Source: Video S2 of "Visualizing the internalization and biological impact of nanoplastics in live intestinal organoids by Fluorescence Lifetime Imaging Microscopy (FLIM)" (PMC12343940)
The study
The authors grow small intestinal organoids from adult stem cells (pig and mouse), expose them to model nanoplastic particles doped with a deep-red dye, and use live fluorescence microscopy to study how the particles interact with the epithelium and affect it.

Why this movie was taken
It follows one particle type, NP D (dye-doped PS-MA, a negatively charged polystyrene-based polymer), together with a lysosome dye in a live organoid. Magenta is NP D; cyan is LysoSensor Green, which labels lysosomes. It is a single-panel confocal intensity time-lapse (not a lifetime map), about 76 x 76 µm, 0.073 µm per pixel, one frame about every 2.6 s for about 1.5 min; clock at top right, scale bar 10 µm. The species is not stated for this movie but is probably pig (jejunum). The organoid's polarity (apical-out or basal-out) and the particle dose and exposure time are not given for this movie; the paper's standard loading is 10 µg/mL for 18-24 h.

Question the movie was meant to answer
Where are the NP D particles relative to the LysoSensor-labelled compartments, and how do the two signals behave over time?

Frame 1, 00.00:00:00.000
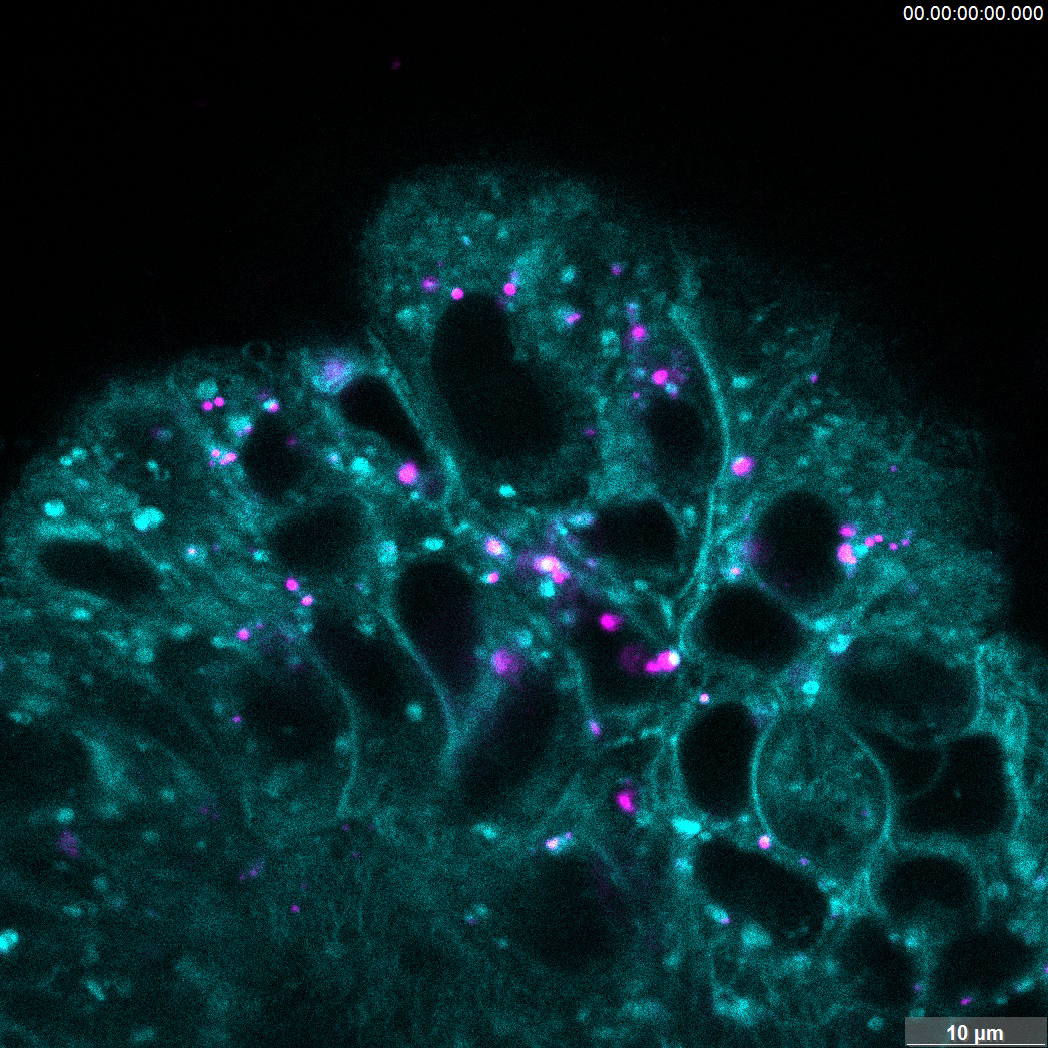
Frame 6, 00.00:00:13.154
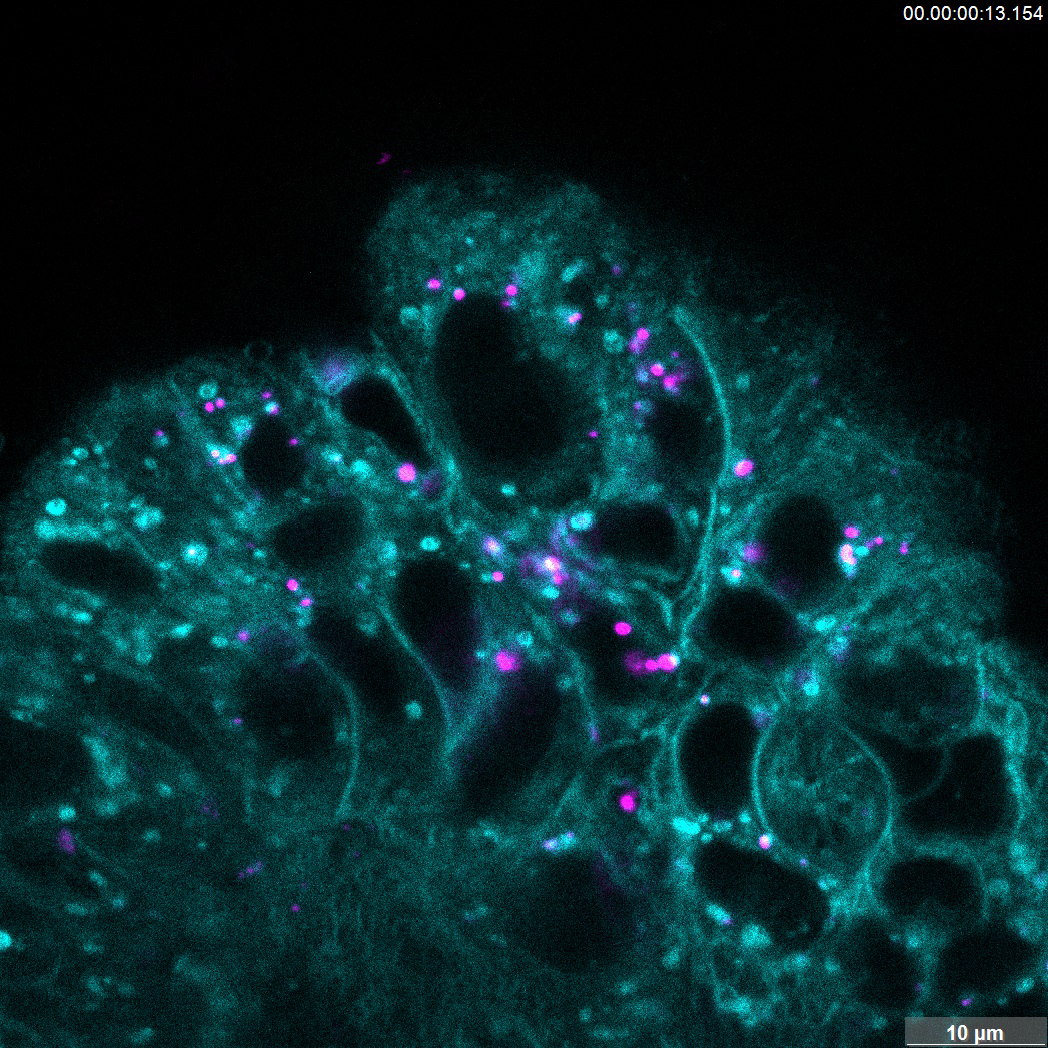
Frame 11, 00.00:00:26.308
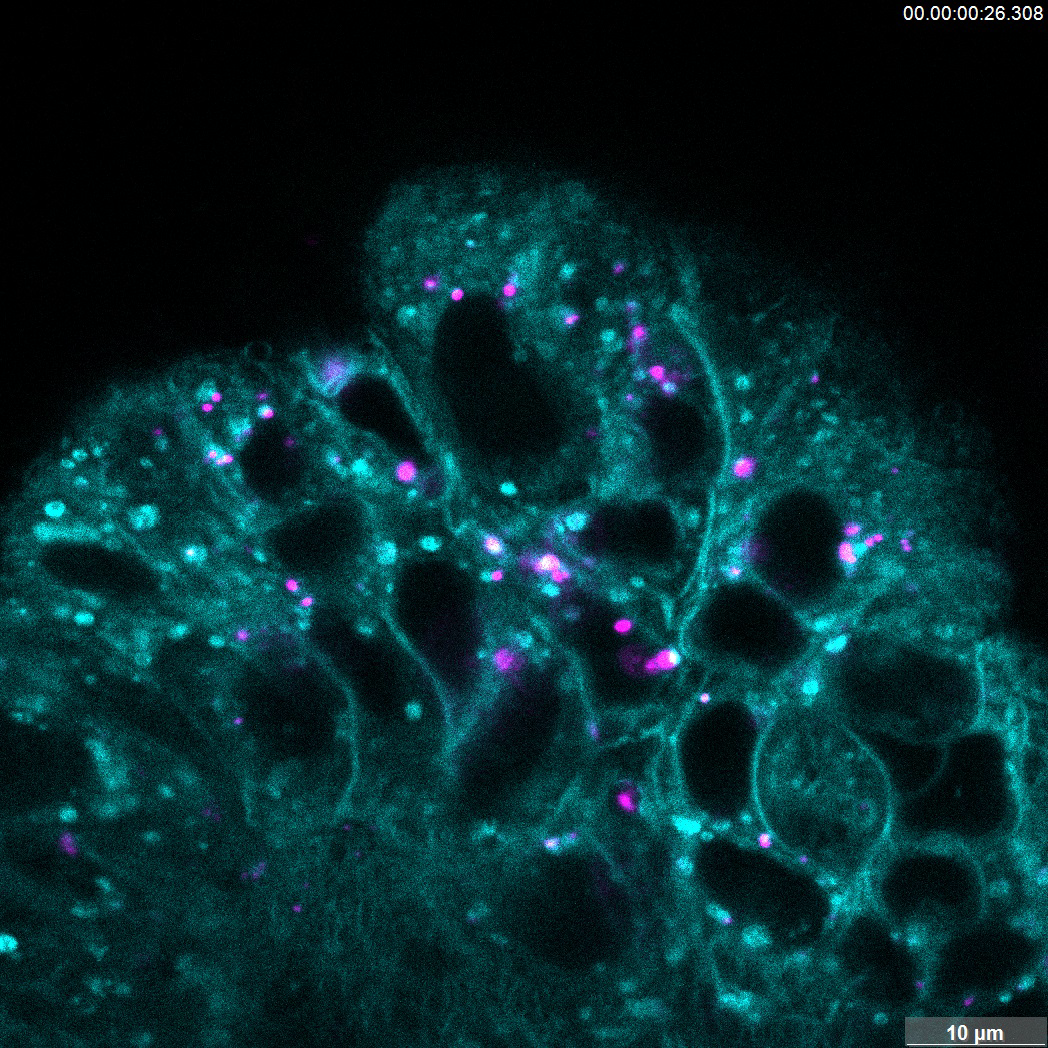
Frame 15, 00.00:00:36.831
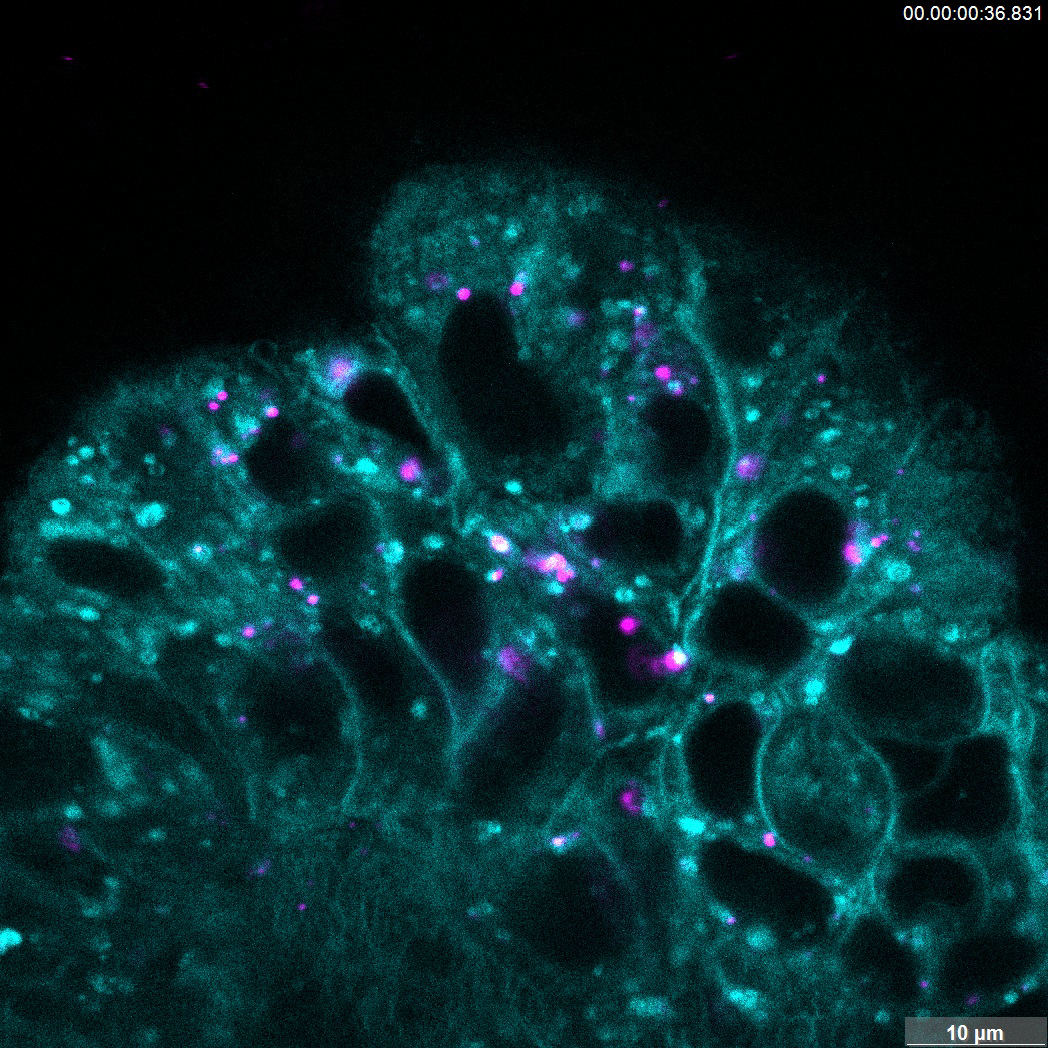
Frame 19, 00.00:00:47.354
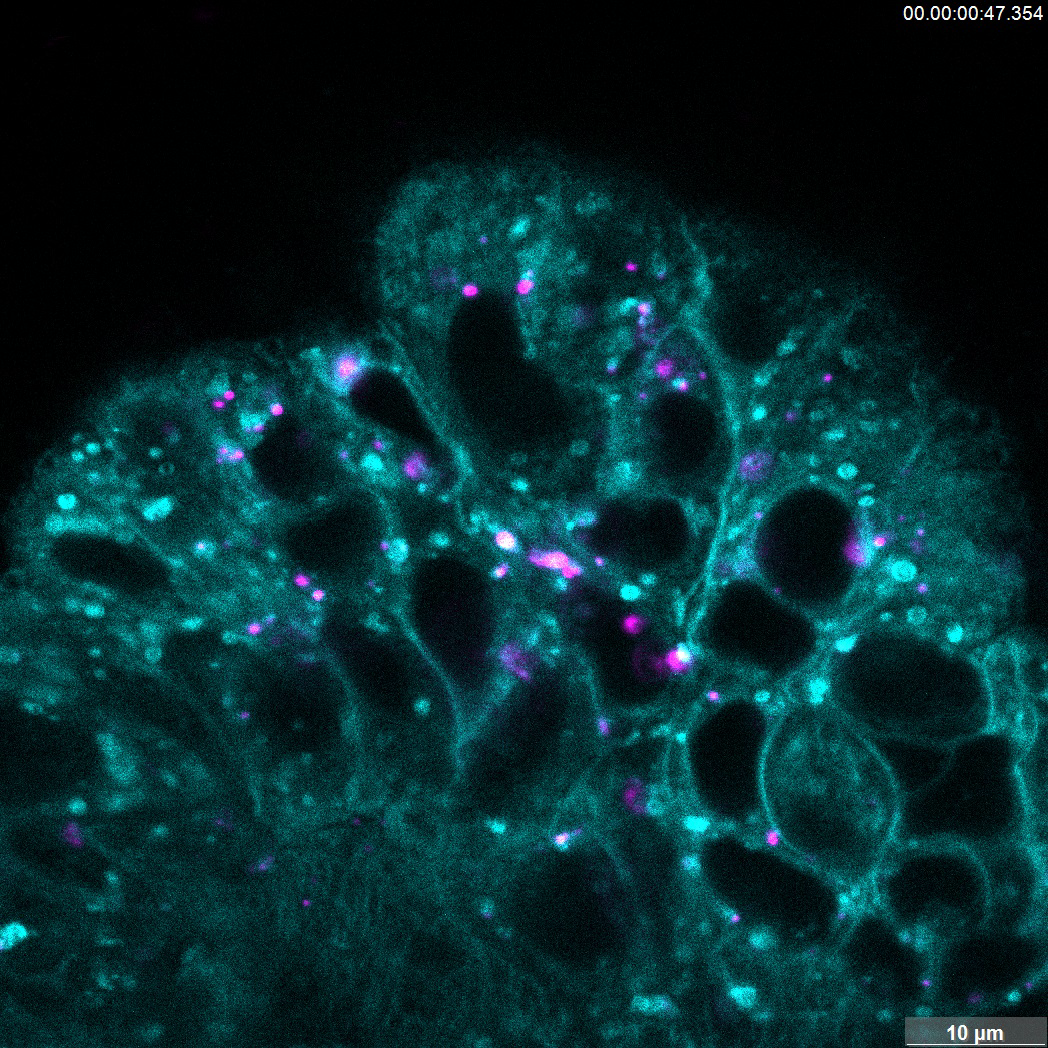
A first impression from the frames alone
NP D appears as two populations, a minority with acidic compartments and a majority without, in a stable ratio. Earlier analysis of this movie put about 30% of NP D puncta on a LysoSensor peak, against about 5% after displacement. The fraction stayed at 27-32% even though the section changed depth. The central group shows both classes side by side: the small cluster keeps both signals throughout, while the band becomes almost pure NP D. If exposure was overnight (not stated for this movie), most endocytosed cargo would be expected in acidic compartments, so a persistent LysoSensor-poor majority is notable. It could mean non-acidic storage, lysosomes whose pH has risen, surface or intercellular clusters, or poor dye loading. The frames cannot separate these.

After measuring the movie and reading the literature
Only some plastic particles sit in acidic compartments
In one imaged gut organoid, about a third of plastic spots clearly overlapped an acid-sensing dye. Whether most of the rest truly lack the dye is unresolved. A second organoid with another plastic looked similar, and the paper already reports partial overlap.

The deciding tests cannot be run on this movie: there is no LAMP1, endosome or membrane marker, no z-stack and no particle-free control. What follows is one organoid, with about 80 particle spots per frame.

The headline fraction is sound. 296 of 962 spot-observations, 31% (CI 25-37%), are greener than matched background allows; in the first frame alone, 22 of 81. Matching peaks gives 22-37% against 3-9% after displacement. Bleed-through is unlikely, because a saturated particle body sits at background green. The fraction shows no clear trend over 87 seconds, but mostly the same spots are counted again, and 26 of 92 tracks cross the threshold.

Whether a majority lacks the dye is unresolved. Only 209 of 962 fall at or below their local background median, which bounds the wholly unenriched share at about 43% (CI 36-52%). Yet fitting a mix of background and lysosome brightness gives 55%, and 60% for NP B. Two discrete groups are not shown. Main-movie fits waver between one and two components and are far less separated than simulated sharp classes; NP B favours two in 7 of 12 frames, so a softer split remains possible. Spots with no green do exist.

In the central group, the small cluster keeps both signals. The band loses much of its green but stays above its surround, so it is not almost pure NP D. The section is changing depth, so this need not be a pH change.

NP B, in one field, gives 692 of 2149, also about a third. Nothing here is particular to NP D.

My reading, which is inference, is that particles are spread along the endo-lysosomal route and an acid dye in one plane marks part of it. Exposure was 18 h and entry is slow, so many may be recent arrivals. Non-acidic storage, lysosomes with raised pH, imaging limits and a few aggregates outside cells all remain possible. Fig. S7 marks particles inside cells, in other, fixed organoids.

The authors report 'partial co-localisation' from these movies, and Fig. S8 shows unmarked magenta-only spots beside arrowed positives. I found no fraction there. The nearest paper I opened reports that most carboxylated polystyrene in A549 cells at 24 h lay in LysoTracker-negative vesicles. Reported lysosomal fractions of other particles range from below 0.1 to above 0.9, and several studies find mainly lysosomal polystyrene. What is left as new is a count with a null. Z-stacks with LAMP1 and Rab5/Rab7 after a pulse-chase would settle the rest.

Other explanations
1. Truly distinct, non-acidic endocytic or storage compartments. About 15%. FOR: persistent negative tracks (54 of 92), flat or dipped green in the negative class, two-class fit and S1 BIC. AGAINST: many intermediates; main-movie BIC mixed.

2. Measurement limits only, nearly all NP really in acidic lumens. About 12%. FOR: peak matching recovers only 80% of LysoSensor peaks one frame later; the least compact third has fewest positives in the main movie, 20% vs 31-40%. AGAINST: bright bodies stay green-negative; offset correction barely matters; S1 lacks that focus trend (its most compact third is lowest, 15%).

3. NP-loaded lysosomes that lost acidity. About 8%. FOR: band green falls while red holds. AGAINST: depth drift could cause it; brighter NP have slightly more positives, 34% vs 19%.

4. Extracellular or intercellular aggregates as main cause. About 8%; possible for a few large central bodies. FOR: green-negative bodies in the central region and inside a dark profile. AGAINST: 0.7% of puncta lie in dark voids and 0.2% within 2 µm of the outer contour. Intercellular spaces were not tested: no membrane marker.

5. Bleed-through or chance making the positives. About 2%. AGAINST: very bright NP at background green, red-green rank correlation 0.16, low nulls.

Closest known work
NEAREST: PMC6861930 (opened): 20 nm carboxylated polystyrene with a near-infrared dye, A549 cells, 24 h apical exposure; 'Most PNP resided in Lysotracker Green-negative vesicles', possibly amphisomes. Same: anionic polystyrene, similar time, acid-dye-negative vesicles. Differs: lung line, no organoid, no counted fraction in the passages read. Left as new here: a count with a null in one pig-type gut organoid field, for a result the source states qualitatively.

PMC9618187 (opened): silica NP in macrophages; lysosomal fraction <0.1 at 4 h, 0.5 at 8 h; at 24 h 0.4 for 920 nm and >0.9 for 119 nm. Warns about saturation and resolution.

PMC3425083 (opened): carboxyl polystyrene in endothelial cells, high LysoSensor co-localisation by 4-24 h, size-dependent, no marked pH change. Contrary expectation.

PMC9824409 (opened): mainly lysosomal in lung cells, some leaving by 24 h.

PMC4657241 (opened): polystyrene of three charges accumulates in LAMP-2 lysosomes.

PMC12343940: the source.

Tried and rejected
- Sharp two-population split: main movie BIC mixed (-9 to +10), far below simulated sharp classes (median 23); but S1 favours two components in 7 of 12 frames, so a soft split is not excluded.
- My first draft said the majority claim fails outright; the two-class fit (55% and 60% unenriched) contradicts that, so it is now 'unresolved'.
- Channel misregistration: offset 1-2 px, little effect.
- Dark ovals as NP D site: 0.7% of puncta against 15% of area.
- LysoSensor shell round NP-filled cores: none in mean profiles.
- S3 WGA association: not used, crosstalk possible.
- The 'bar' track in a check hops between objects; its green jumps were not interpreted.
- Searches found no lysosome fraction for nanoplastics in gut organoids beyond the source.

